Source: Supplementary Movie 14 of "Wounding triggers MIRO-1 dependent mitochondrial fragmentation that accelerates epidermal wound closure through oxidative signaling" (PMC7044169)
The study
The authors wound the epidermis of living adult C. elegans with a laser or a needle, image mitochondria, actin and signalling reporters, and use mutants and drugs to ask how mitochondrial shape relates to wound repair.

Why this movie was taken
It follows the small GTPase RHO-1, a regulator of actin filaments in wound closure, in animals with different mitochondrial shapes. The adult epidermis expresses eGFP::rGBD (col-19 promoter), a sensor for RHO-1 activity. Three panels, each labelled: wild type (WT, top left); drp-1, lacking a mitochondrial fission protein, with elongated mitochondria (top right); fzo-1, lacking a mitochondrial fusion protein, with fragmented mitochondria (bottom left). The bottom right is empty. Colours are a pseudo-colour intensity scale, apparently from blue (low) through yellow and red to white (high), not separate markers. Mitochondria are not labelled. The clock runs from 00.000 to 06.500 over 27 frames; its unit is not printed (probably minutes). Scale bars probably 10 µm, as in the related figure. The wounding method for this movie is not confirmed.

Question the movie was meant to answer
Does the RHO-1 sensor signal change in the epidermis after wounding, where and when, and does this differ between the three genotypes?

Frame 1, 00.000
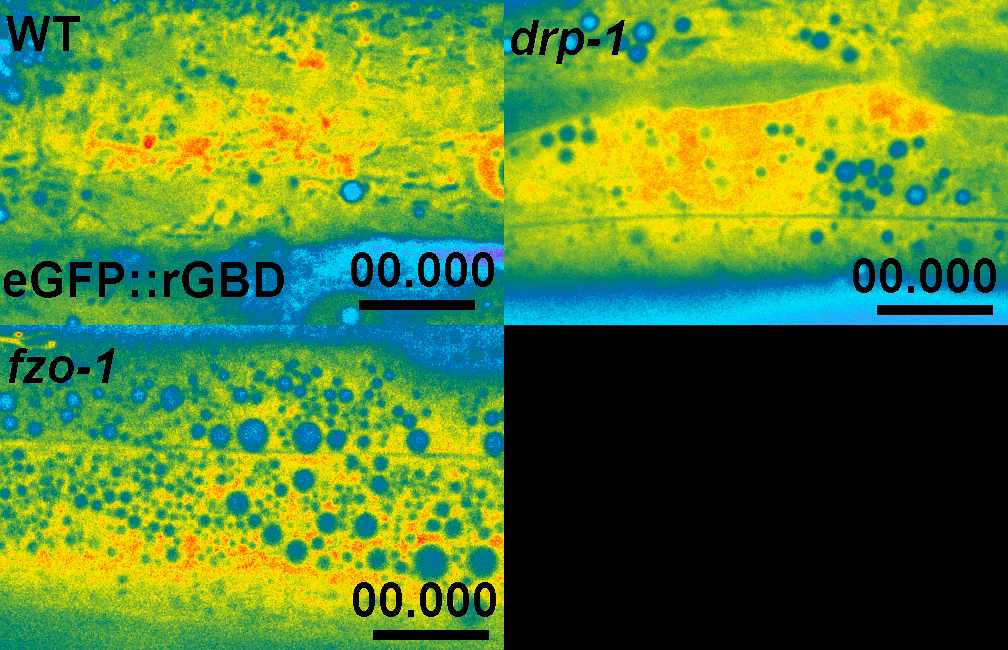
The epidermis filmed here is probably the main syncytium, hyp7, a thin sheet of shared cytoplasm beneath the cuticle. With no cell borders to close across, a wound in it must be repaired by the sheet's own membrane and cytoskeleton. RHO-1 is a switch: when GTP-bound at the membrane, it can drive formin-based actin assembly and myosin contraction. In this epidermis, however, the actin ring that closes a wound is known to be built by CDC-42 and Arp2/3, not pulled shut as an actomyosin purse string, and RHO-1 and non-muscle myosin restrain it (PMC7855202). More active RHO-1 therefore need not mean better repair. The sensor's rGBD domain binds active RHO-1, so local activation should draw it out of the cytosol into a focus or ring. The mutants ask whether hyperfused (drp-1) or fragmented (fzo-1) mitochondria alter this response.

All three epidermes look unwounded or not yet responding: none shows a discrete sensor focus or ring that marks a wound. The sensor is spread through the cytoplasm, and its broad brighter areas may reflect thicker cytoplasm as much as RHO-1 activity. It is excluded from round organelles, probably lipid droplets or vesicles, which crowd the fzo-1 cytoplasm, form clusters in drp-1 and are sparser in WT. WT also has narrow, slit-like exclusions that could be mitochondria, though these are unlabelled. Because baselines differ, each animal is best compared with its own start.

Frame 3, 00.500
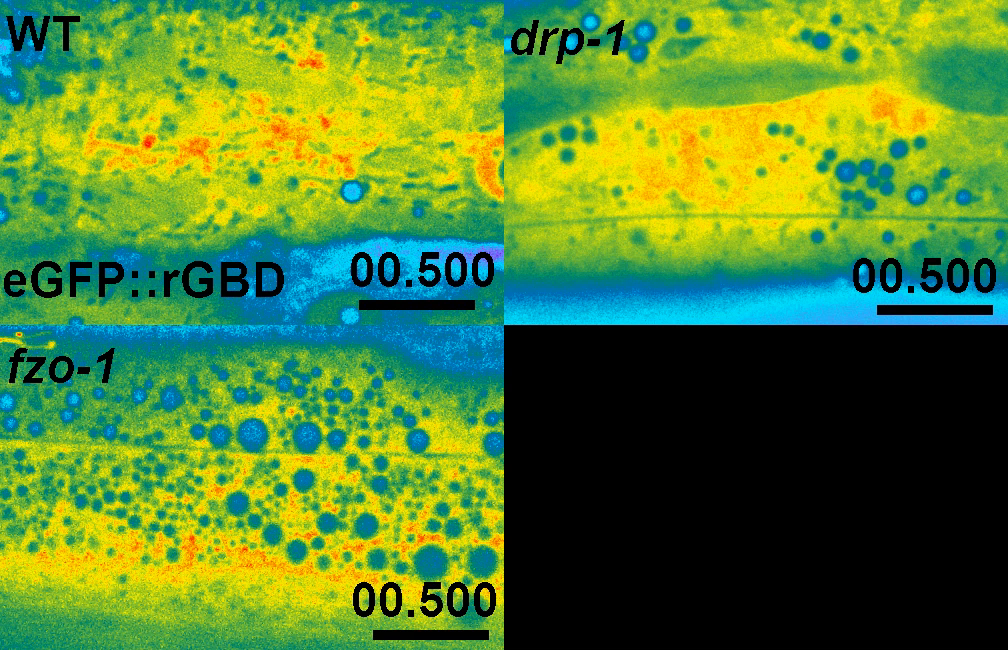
All three epidermes stay at baseline: the RHO-1 sensor still forms no focus, ring or patch that would mark local activation. The round organelles keep their places and the cytoplasm shows no hole or flow toward one point, so there is no sign yet that any of the sheets has been breached.

The only drift is in drp-1, where the brightest cytoplasm dims slightly and its margins retreat. The loss is broad, with no matching gain at a membrane or focus, so it probably reflects bleaching or a small focus shift rather than sensor being recruited elsewhere.

WT and fzo-1 keep nearly the same pattern, including the small bright spots in WT. Those spots were there from the start and do not grow, which argues against their being a new wound response. This steady stretch gives each genotype a baseline, against which a later local rise would stand out.

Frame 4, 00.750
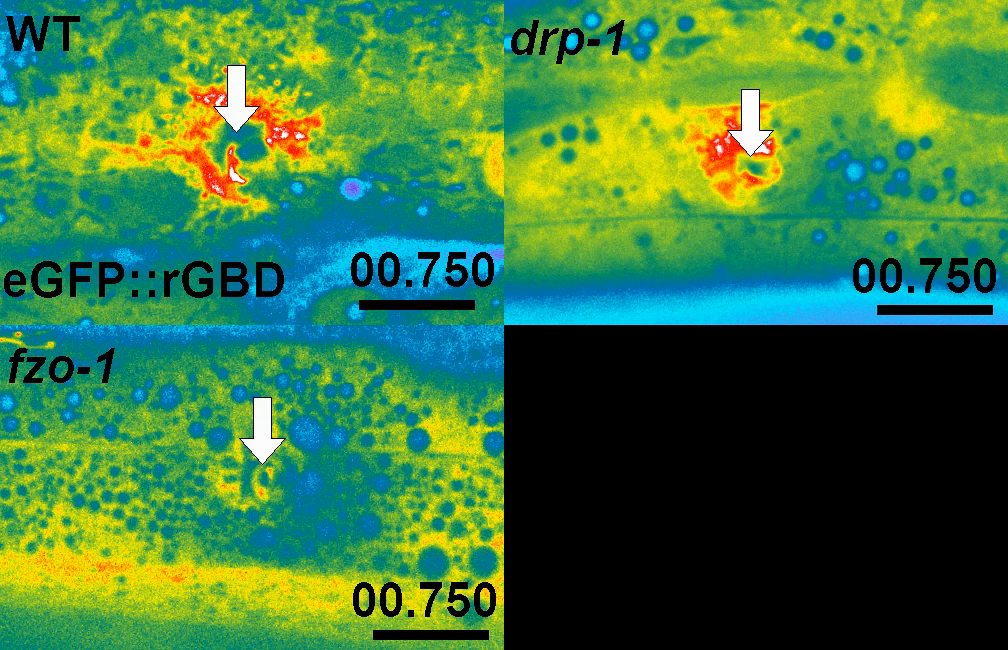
All three epidermes have now been wounded, and the sheet around each arrowed site responds within one frame interval (about 15 s if the clock is in minutes). In WT, the RHO-1 sensor is concentrated in irregular, branching patches around a sensor-poor gap, with a bright curved sliver at its edge. In drp-1, it forms a more compact bright cluster around a smaller gap. fzo-1 shows only small, weak crescents, no brighter than cytoplasm elsewhere in that animal, although the arrow hides part of each wound.

The WT and drp-1 patches exceed their own baselines, which fits sensor binding to newly active RHO-1. Cytoplasm heaped up by the injury could contribute, as could the autofluorescent scar that laser wounds leave at once in this epidermis (PMC7043892), and no clean ring has formed.

The surrounding cytoplasm loses sensor at the same moment. In WT the loss spreads over most of the visible sheet. In drp-1 and fzo-1 it is one-sided, falling sharply beside the wound toward the large organelles and little on the opposite side. Local bleaching by the wounding beam, leakage, displacement out of focus or recruitment could each cause this. The weak fzo-1 response could be genotype-dependent, but a milder wound, its organelle-crowded cytoplasm or this local loss of sensor could also explain it.

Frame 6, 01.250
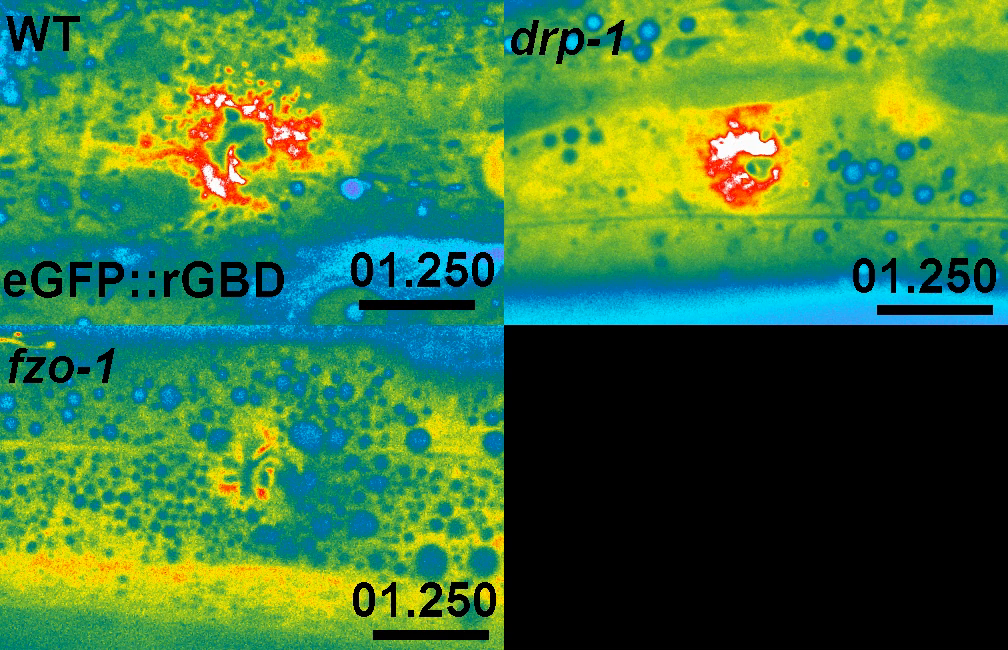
The WT and drp-1 epidermes are still adding RHO-1 sensor at their wounds. The occupied zones barely widen; instead they fill in, so the pattern seems to be set early and then intensified. In WT, bright patches grow and link into a ragged, nearly complete collar around the gap. In drp-1, most of the rise comes in the first half of the interval and then slows, leaving a C-shaped cluster that is strongest along one side of the gap. Both reach the top of the scale, so their peaks cannot be ranked.

This continuing gain weakens the case for static damage autofluorescence and fits ongoing RHO-1 activation, perhaps reinforced by feedback on its activators. Slow cytoplasmic accumulation remains possible. Cytoplasm beside the drp-1 wound regains about half of what it lost, so recruitment is not visibly depleting it. In fzo-1 the matching zone near the large organelles regains much less, which suggests slower mixing through the crowded cytoplasm or a greater loss.

fzo-1 also responds, but weakly: its crescents brighten, without a collar. A short streak is now visible beside them, but the arrow covered that spot before, so it may have formed at the moment of wounding. No gap has clearly closed, so signalling appears to precede closure.

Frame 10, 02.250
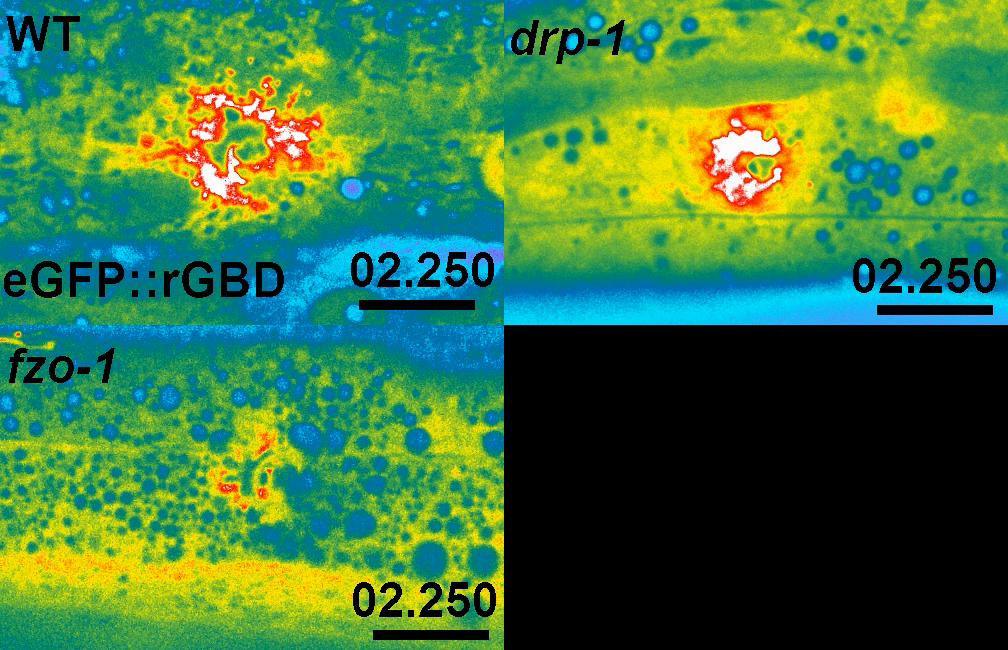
The WT and drp-1 epidermes keep adding RHO-1 sensor to the zones already marked, but more slowly than just after injury. In WT, the strongest patches thicken and partly join, most clearly where the curved sliver merges with its neighbour, and from about 02.000 raised sensor surrounds the gap without a break. Short bright branches and a small curled structure also sharpen just outside the collar, perhaps membrane folds or cytoplasm squeezed between organelles. In drp-1, separate patches fuse into a nearly continuous C around the gap, with a modest halo building outside it.

The WT gap becomes less sensor-poor. Cytoplasm or membrane may be refilling it, though out-of-focus light from the brighter collar could do the same. Neither outer edge moves inward, and the drp-1 edge moves outward instead. RHO-1 activation, if that is what the sensor reports, is still building without visible contraction, as might be expected where closure does not use a myosin purse string.

fzo-1 is also still rising, at a much lower level: the strongly marked area in its crescents and streak grows several-fold from a very small start, and a weak haze fills in around them without joining them into a collar. Its response is therefore limited in extent but has not stopped, so a slower build-up and a milder wound both remain possible.

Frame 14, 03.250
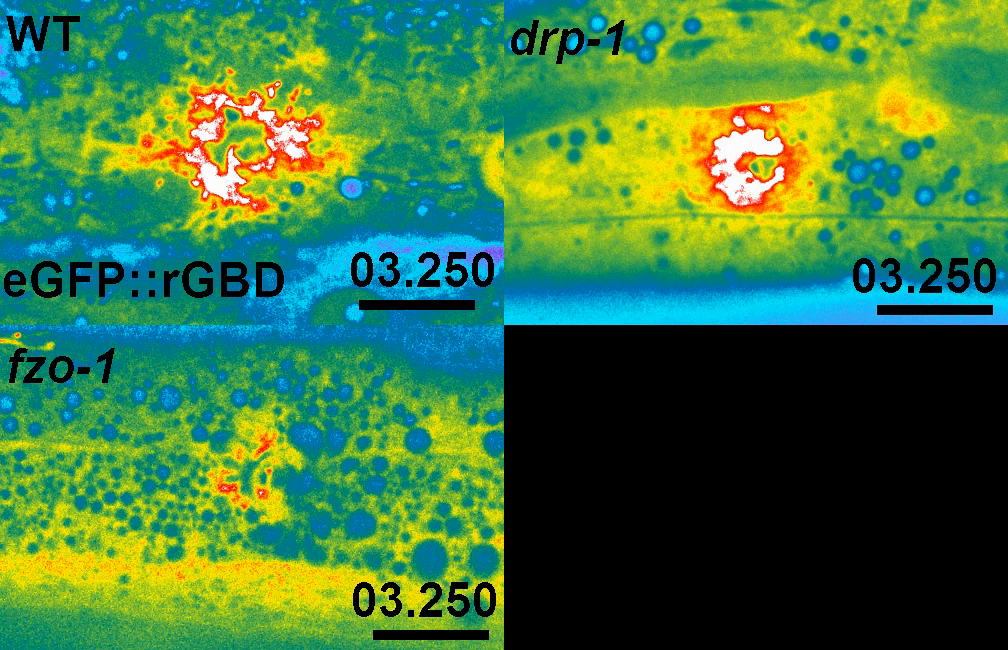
The WT and drp-1 epidermes are still adding RHO-1 sensor at the wound, more slowly than before but clearly. The area at the top of the scale grows by about half in each. In WT, bright patches within the collar thicken and join while the branching outline stays recognisable. In drp-1, the C consolidates into a more solid band, and sensor also strengthens in a separate patch between the wound and the nearby cytoplasmic margin. This signal stops at that margin, perhaps because the cytoplasm thins there or a boundary limits its spread.

A stable pattern that keeps intensifying suggests that sensor binding near the wound outpaces its release, as continued RHO-1 activation would allow; slow build-up of cytoplasm remains possible. Both rims thicken inward and outward together, so each gap narrows slightly while the collar's outer edge moves out. That is encroachment by added sensor, not contraction.

fzo-1 keeps its weak, separate crescents and streak, which brighten only a little more. Another minute without a collar, if the clock is in minutes, makes a short delay less likely, but does not separate genotype from wound severity.

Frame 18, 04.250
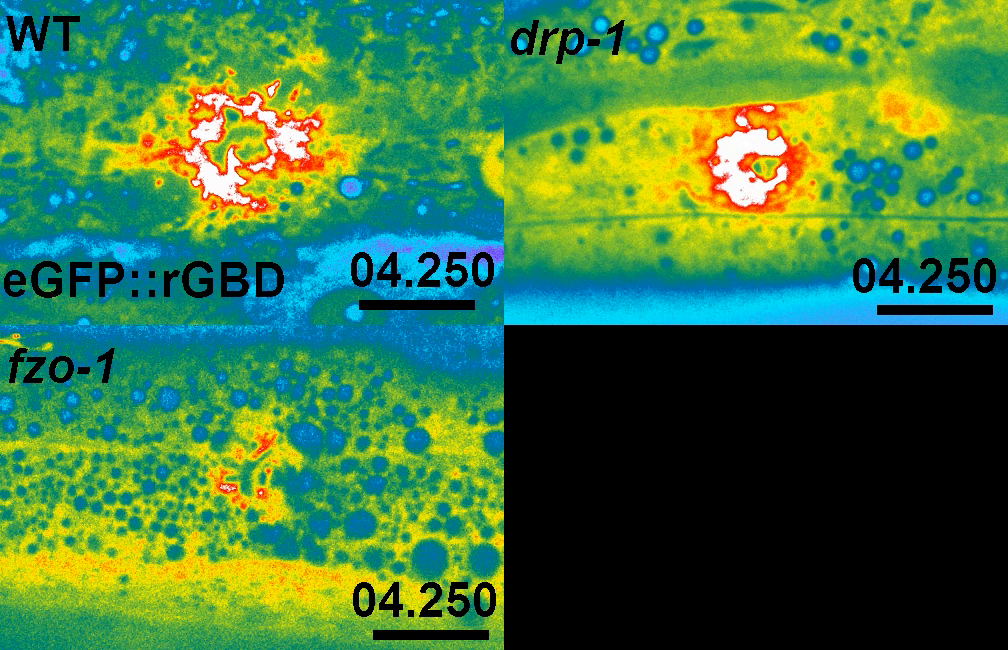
The WT epidermis is still building its RHO-1 sensor response at the same sites, at a decreasing rate rather than at a plateau. Its top-of-scale area grows by roughly another quarter, and from about 03.500 strong signal closes the collar right around the gap. The drp-1 epidermis gains somewhat less: the C becomes more solid, the halo and the patch at the cytoplasmic margin strengthen slightly, and signal just below the top of the scale now bridges the open side of the C. Both gaps remain, slightly narrower, while the outer edges creep outward.

WT cytoplasm away from the wound hardly changes meanwhile, so the gain is local and not a general brightening. Holding and extending this pattern probably takes continued RHO-1 activation, because Rho-family GTPases normally cycle off through GTP hydrolysis. Sensor trapped in damaged or heaped cytoplasm could also persist, and saturation hides changes in the brightest areas.

In fzo-1, the crescents and streak stay separate but also strengthen slowly, and a small core in the outer crescent now reaches the top of the scale. Its response is therefore weak mainly in how much of the wound edge takes part, rather than a complete failure to concentrate sensor. The surrounding organelles do not converge on any wound: the drp-1 animal shifts slightly as a whole, so no sheet is visibly drawing inward yet.

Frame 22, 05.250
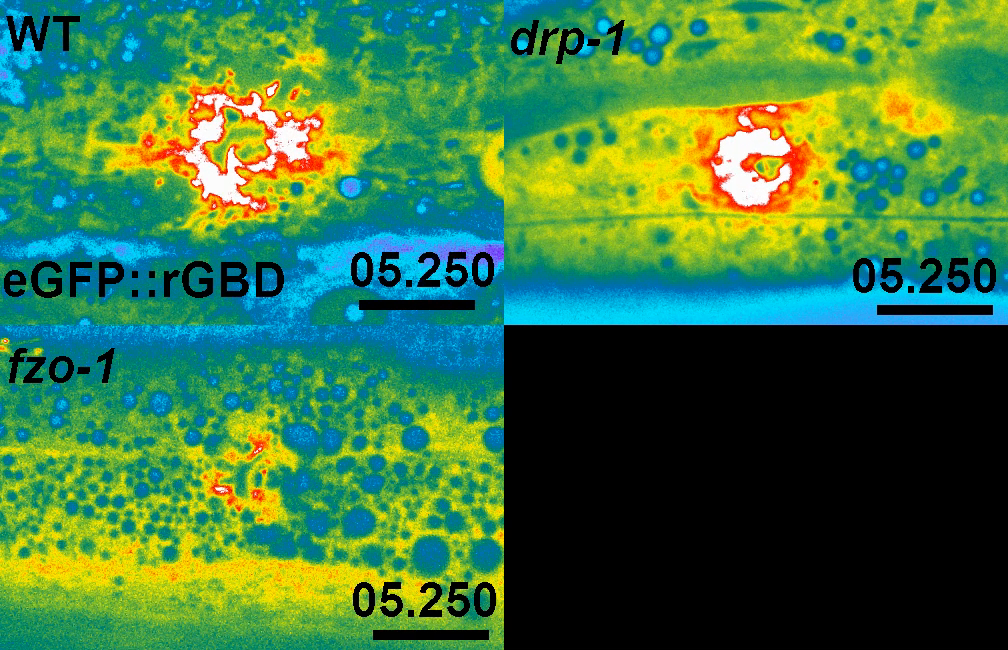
The WT and drp-1 epidermes keep adding RHO-1 sensor within the wound zones they already had, more slowly again. In WT, the collar and its outer branches keep their pattern, but the top-of-scale area still grows by about 15%, its rim thickening both toward the gap and outward. In drp-1, the gain is smaller, about 7%, and the halo is nearly steady while the gap persists. Activation that still slightly exceeds inactivation would explain this, although slow trapping of sensor could do the same and saturation hides part of the change.

In fzo-1, the upper streak gains a small intense core and the crescents strengthen a little, but they remain separate and no collar forms. Local sensor binding may therefore still be rising at the few responding sites without spreading around the wound. The wound and nearby organelles shift the same way, and small organelles change in sharpness, so this is more likely sheet movement and a focus change than contraction toward the wound. That focus change could also account for part of the streak's gain.

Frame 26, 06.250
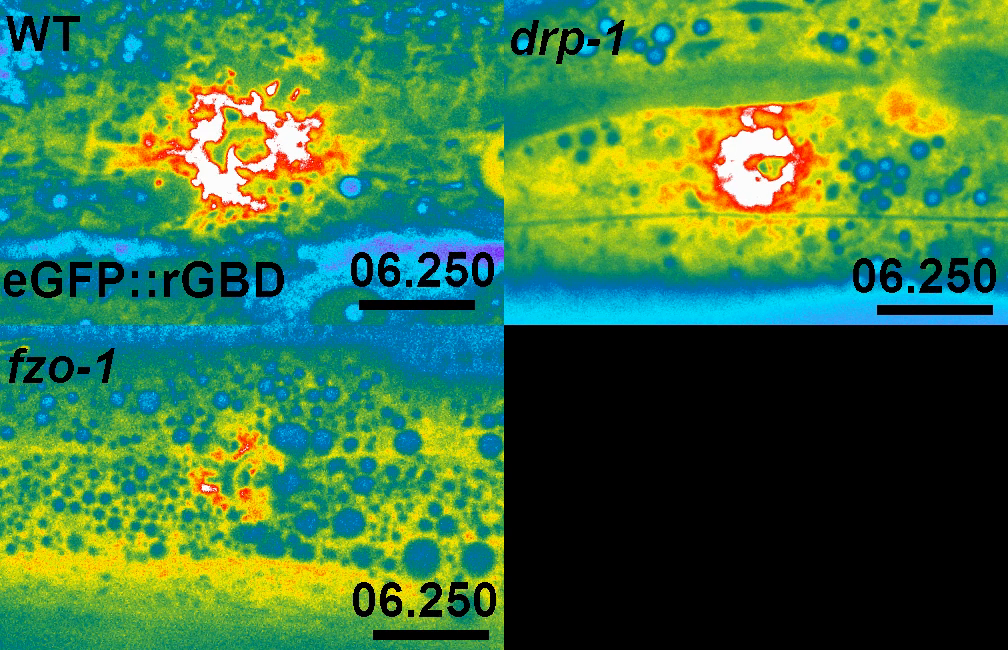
The WT and drp-1 epidermes are still slowly adding RHO-1 sensor at the wound; the top-of-scale area grows by about a tenth in each. In drp-1, the C is now linked across its open side by signal only just below the top of the scale, making an uneven ring with a small off-centre gap, while the halo toward the cytoplasmic margin strengthens slightly. The ring's outer edge edges outward, so the gap is probably being encroached on by added sensor rather than closed by contraction. WT keeps its ragged collar, whose rim thickens a little on both sides and narrows the gap slightly, consistent with activation still slightly ahead of inactivation, although saturation hides further gains.

In fzo-1, the crescent farthest from the large organelles gains a slightly larger intense core, but the upper streak's core shrinks again, so its earlier gain was probably a focus effect. Organelles and wound drift the same way by about 1 µm, if the bar is 10 µm, but not equally: tissue on each side moves slightly away from the wound. That argues for body movement or stretch, not closure. About 5.5 minutes after injury, if the clock is in minutes, fzo-1 still lacks a collar: a sparse response, with wound severity still unexcluded.

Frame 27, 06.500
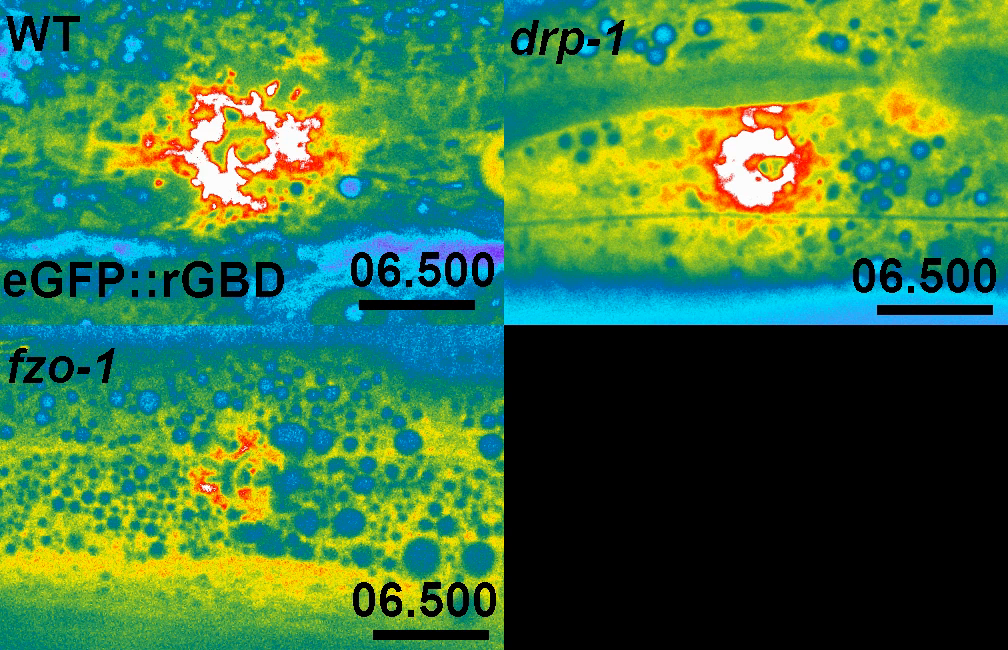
All three epidermes hold their wound responses with no clear change over this last, short interval. The WT collar, the uneven drp-1 ring and the sparse fzo-1 crescents keep their places, and the bright core in fzo-1 varies only slightly.

The RHO-1 sensor thus rose within one frame of wounding, built up fastest over the next few minutes and, in WT and drp-1, was still growing slowly when the movie stopped, as continued local activation would allow. Their gaps narrowed as the rims thickened, but the outer edges moved outward, so the movie ends during signalling, before demonstrable closure. In other work on this epidermis, the actin ring is clear by about 5 min and constricts afterwards (PMC7043892).

fzo-1 recruits less sensor, though it too rose slowly. This fits fragmented mitochondria lowering RHO-1 activity, probably through mitochondrial ROS, which are known to inhibit RHO-1 here and thereby promote closure; fzo-1 wounds are reported to close faster, not slower (PMC9712903). The weak signal therefore need not mean poor repair, although closure is not measured in this movie. With one animal per genotype, wound severity and organelle crowding remain alternatives, and saturation prevents ranking WT against drp-1.

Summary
The adult C. elegans epidermis, probably the hyp7 syncytium, must repair a wound within one shared cytoplasm. Its actin ring is known to depend on CDC-42 and Arp2/3, with RHO-1 and myosin restraining closure (PMC7855202); the eGFP::rGBD sensor binds active RHO-1. From 00.000 to 00.500, all three sheets stayed at baseline, with sensor spread through the cytoplasm. By 00.750, all were wounded and sensor had gathered beside each wound, strongly in WT and drp-1 and weakly in fzo-1, while surrounding cytoplasm dimmed. WT then filled in a ragged collar, unbroken from about 02.000, and drp-1 a compact C, bridged at its open side by lower signal from about 04.000. Both gained fastest early and kept gaining, ever more slowly, to 06.500 without a clear plateau. fzo-1 formed only separate crescents and a streak, which also rose slowly, with a few intense points by 04.250. From 02.250 to 06.500 the WT and drp-1 gaps narrowed by about a quarter as their rims thickened, but the outer edges moved outward. The movie therefore shows apparent signalling without contraction or demonstrable closure.

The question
The movie answers this partly. The sensor rises locally after wounding in all three animals, between 00.500 and 00.750, right at the wound edge, and is still rising slowly in WT and drp-1 near the end. fzo-1 responds much less than either, with no collar by 06.500. drp-1 is more compact, but saturation prevents ranking its strength against WT. The fzo-1 result fits lower RHO-1 activity with fragmented mitochondria. In other work, mitochondrial ROS inhibit RHO-1 here and promote closure, and fzo-1 wounds close faster (PMC9712903), so less RHO-1 signal may go with better repair. However, one animal per genotype cannot exclude a milder wound, organelle crowding, local loss of sensor or different sensor levels, and no inert GFP control separates binding from heaped cytoplasm.

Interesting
1. The WT and drp-1 patterns were largely set by 01.000, then intensified and thickened both inward and outward. An early calcium signal or the damage footprint might fix them. The pattern is clear; its cause is uncertain. Imaging calcium with the sensor, varying wound size and using a non-binding rGBD would test this.

2. In drp-1, a separate sensor patch strengthened at the cytoplasmic margin near the wound, clearly by 03.250. Active RHO-1 might collect at an attachment or membrane boundary there, for instance where the thick lateral epidermis meets the thin part over muscle, or cytoplasm might be thicker. I am confident of the patch, not its meaning. Membrane and hemidesmosome markers, with wounds at varied distances from the margin, would help.

3. Wounding dimmed the cytoplasm mostly on one side in drp-1 and fzo-1, toward the large organelles. In drp-1 it largely recovered by 03.250; in fzo-1 it stayed dim, and the sparse signal lies mainly away from that zone. Crowded organelles might slow sensor diffusion, so the weak fzo-1 signal could partly reflect supply. This is tentative in one animal. Photobleaching recovery of free GFP and of the sensor, plus reducing droplets in fzo-1, would test it.

